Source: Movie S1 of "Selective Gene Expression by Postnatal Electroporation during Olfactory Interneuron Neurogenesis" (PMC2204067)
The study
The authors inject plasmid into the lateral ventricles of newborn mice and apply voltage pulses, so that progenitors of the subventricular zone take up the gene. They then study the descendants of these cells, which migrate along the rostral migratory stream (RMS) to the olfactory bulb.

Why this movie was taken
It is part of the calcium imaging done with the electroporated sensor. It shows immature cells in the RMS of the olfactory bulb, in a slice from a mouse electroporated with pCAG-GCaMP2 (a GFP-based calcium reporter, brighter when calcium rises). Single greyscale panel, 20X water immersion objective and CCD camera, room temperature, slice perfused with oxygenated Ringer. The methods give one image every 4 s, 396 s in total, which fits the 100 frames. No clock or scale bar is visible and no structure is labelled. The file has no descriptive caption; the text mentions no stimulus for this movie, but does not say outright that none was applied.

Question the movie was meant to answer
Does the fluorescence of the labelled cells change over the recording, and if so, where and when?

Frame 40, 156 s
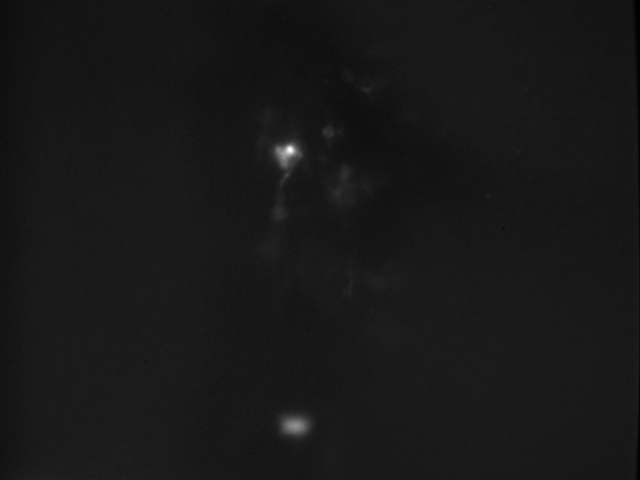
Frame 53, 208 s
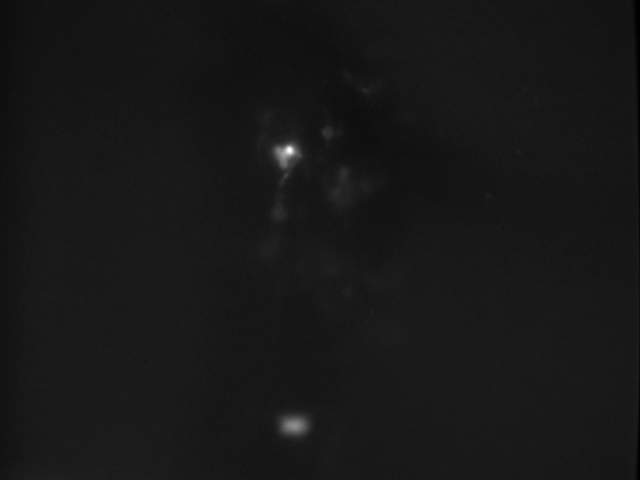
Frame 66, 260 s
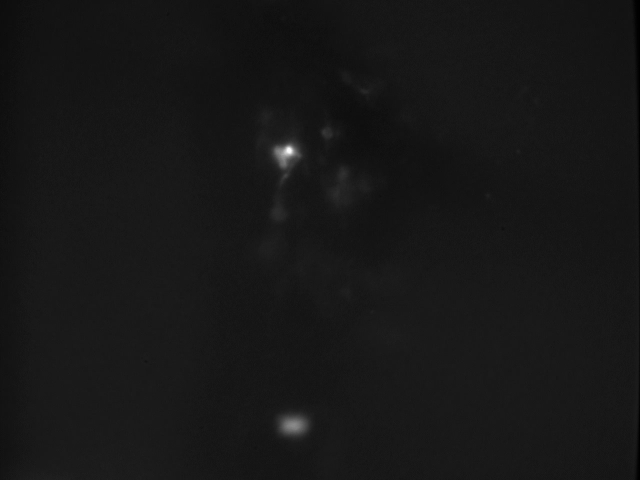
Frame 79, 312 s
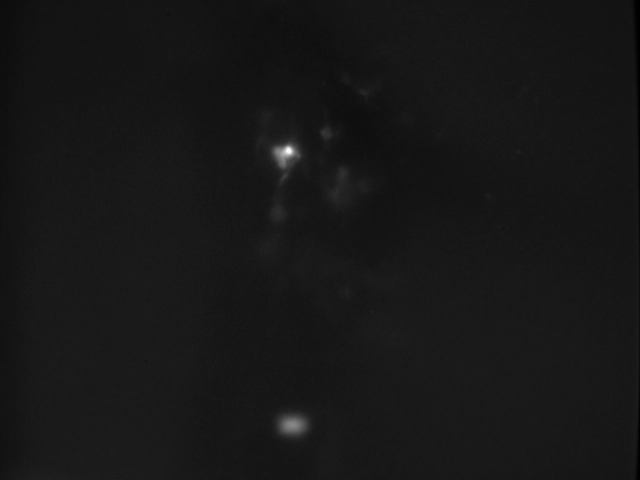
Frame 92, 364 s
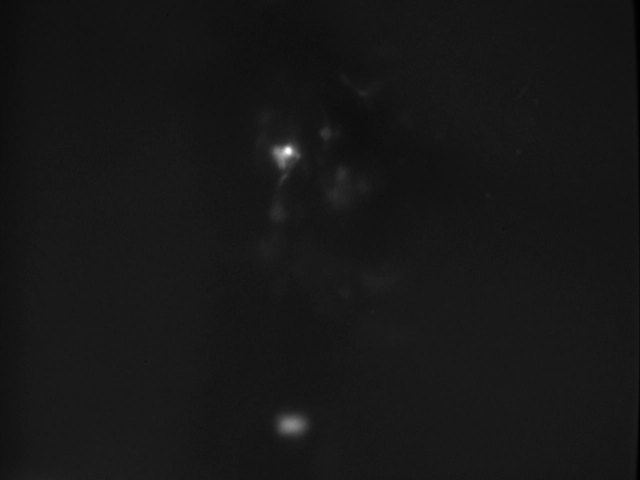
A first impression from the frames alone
Two widely separated cells fire at nearly the same times, with no fixed leader. Notes put the small cell's peaks at 160, 244, 292 and 380 s and the curved cell's rises at 88, 168, 244 to 248, 284 and 376 s. All four small-cell events fall within about 8 s of a curved-cell event, although their gaps are irregular (about 84, 48 and 88 s against about 78, 38 and 92 s). The leader switches: the small cell is first at 160 s, the two are close at 244 s, and the curved cell is first at 284 and 376 s. Inference: irregular shared timing without a fixed order fits common input, such as ambient transmitter or unlabelled coupled cells, better than one cell driving the other. This pairing was picked out after seeing the data, with four events, and one curved-cell event (168 s) is small.

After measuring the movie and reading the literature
Real cell flashes, but the pairing is borderline
Immature cells in one mouse olfactory bulb slice flash with calcium at the times the first reader listed, but whether two distant cells really share their timing (4 of 4 flashes within 8 seconds) cannot be decided, because it passes some corrected chance tests and fails others.

The two cells' signals are real; their partnership is undecided. No second movie, longer recording or blocker exists, so the proposed cause, common input, is untested.

After removing a slow drift of a few pixels, the small cell beyond the swelling brightens at 160, 244, 292 and 380 s, and the curved cell at 88, 168, 244-248, 284 and 376 s, as the first reader wrote. The strongest rises reach 20-28 % of local fluorescence and decay over roughly 10-20 s. None of three background regions shows an event, residual motion is below 0.1 pixel, and video compression does not create steps. Calcium transients are the natural reading (inference from shape, locality and sensor).

Four of four small-cell events and four of five curved-cell events match within 8 s, and the order switches: small first, about together, then curved first twice. But only two of four match within 4 s and none in the same frame, and the curved cell's largest event, at 88 s, is unaccompanied.

The pair was noticed after looking, so I corrected for all 21 pairs of seven sites. Trace correlation gives p=0.34. Event matching, with intervals shuffled, gives p=0.02-0.03 at the 8 s window and 0.03-0.08 when other windows are counted too. A second pair of dim sites does as well. The answer therefore depends on the test.

A field-wide signal is possible. At 240-252 s six of seven sites peak, and summed activity is more clumped than in shifted traces (p about 0.008). Against it, p rises to 0.06 without that episode, and the five other sites alone show no excess (p=0.31). One cell driving the other is unlikely, since the lag changes sign across about 204 pixels. More orderly is a local feature: the curved structure's second lobe follows the first by about 4 s in four of four shared events, perhaps one cell and its process or two neighbours.

The authors cite this movie for 'intrinsic calcium waves' in immature RMS cells, with no timing analysis in the passages read. All four figures were opened; only Fig. 3 shows calcium imaging, and its panel G looks like this field in a potassium test, plotting another cell. Spontaneous transients in SVZ cells, with GABA as a regulator, and in adult-born bulb cells are known. What would be new is loose shared timing among RMS cells, which I put at 35 %. Longer recordings with pre-chosen sites and a pre-set window would settle it.

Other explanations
(1) Weak shared drive across the field (ambient GABA or glutamate, ATP, unlabelled astrocytes), recruiting changing subsets: about 40 %. For: 6 of 7 units peak at 240-252 s; no fixed order in the pair; two of 21 pairs pass event matching at 8 s. Against: field clumping p=0.06 without 228-264 s, no excess among other units, fails trace correlation; the small cell is silent at 88 s. Mechanism untested. (2) Direct coupling of the two cells: about 4 %. Against: lag changes sign (-8 to +8 s), about 204 px apart, no visible contact. (3) Artefact of motion, focus, lamp or codec: about 3 %. Against: 0 of 3 flat backgrounds with events, local signals, differing times, smooth drift. (4) Undeclared or earlier stimulus as cause of timing: about 3 %. Fig. 3G shows what looks like this same field given 100 mM KCl, in an unknown order; the cluster changes at most 1.5 % here, so this movie does not look like that run, and the text calls it intrinsic.

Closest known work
Nearest: PMC2204067 (opened), same movie, reports intrinsic calcium waves; gives no timing between cells, which is all that is left as new here, and it is borderline. PMC3904109 (opened passages): spontaneous calcium transients in SVZ cells in slices (4.8 per min, unchanged by TTX; cites an effect of bicuculline on baseline transients), proposes that phasic GABA could synchronize; differs in region (SVZ), dye and lack of pair analysis in the passages read. PMC10023654 (opened passages): spontaneous calcium transients in adult-born bulb cells in vivo; differs in stage and preparation. PMC4602088 (search listing only): SVZ progenitors form gap junctions with glia. Searches in checks showed no measured synchrony between RMS neuroblasts; from memory, gap-junction calcium waves among postnatal SVZ progenitors are published, but I did not find or open that paper.

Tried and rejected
Motion, focus, codec refresh and lamp flicker as cause of the transients. Fixed-order propagation between the two cells (lag changes sign). Automated sites: 14 units p=0.03 for maximum co-activity, but five lie in the halo of the bright cluster; nine clean units p=0.22 (variance p=0.06; 0.016 with a 6-frame window); seven without the pair p=0.96. Pair without 228-264 s: p=0.066 with lobe 1, 0.013 with lobe 2, uncorrected. Second lobe as replication: 3 of 4, p=0.05-0.06, 0.40 corrected, and not independent of lobe 1. My first report leaned on the correlation test alone and called the pair no better than chance; checks went against that, so I raised the shared-timing probability from 0.25 to 0.35. Limits: the 8 s window came from the same data, sites were hand-chosen, and the pair has four events.

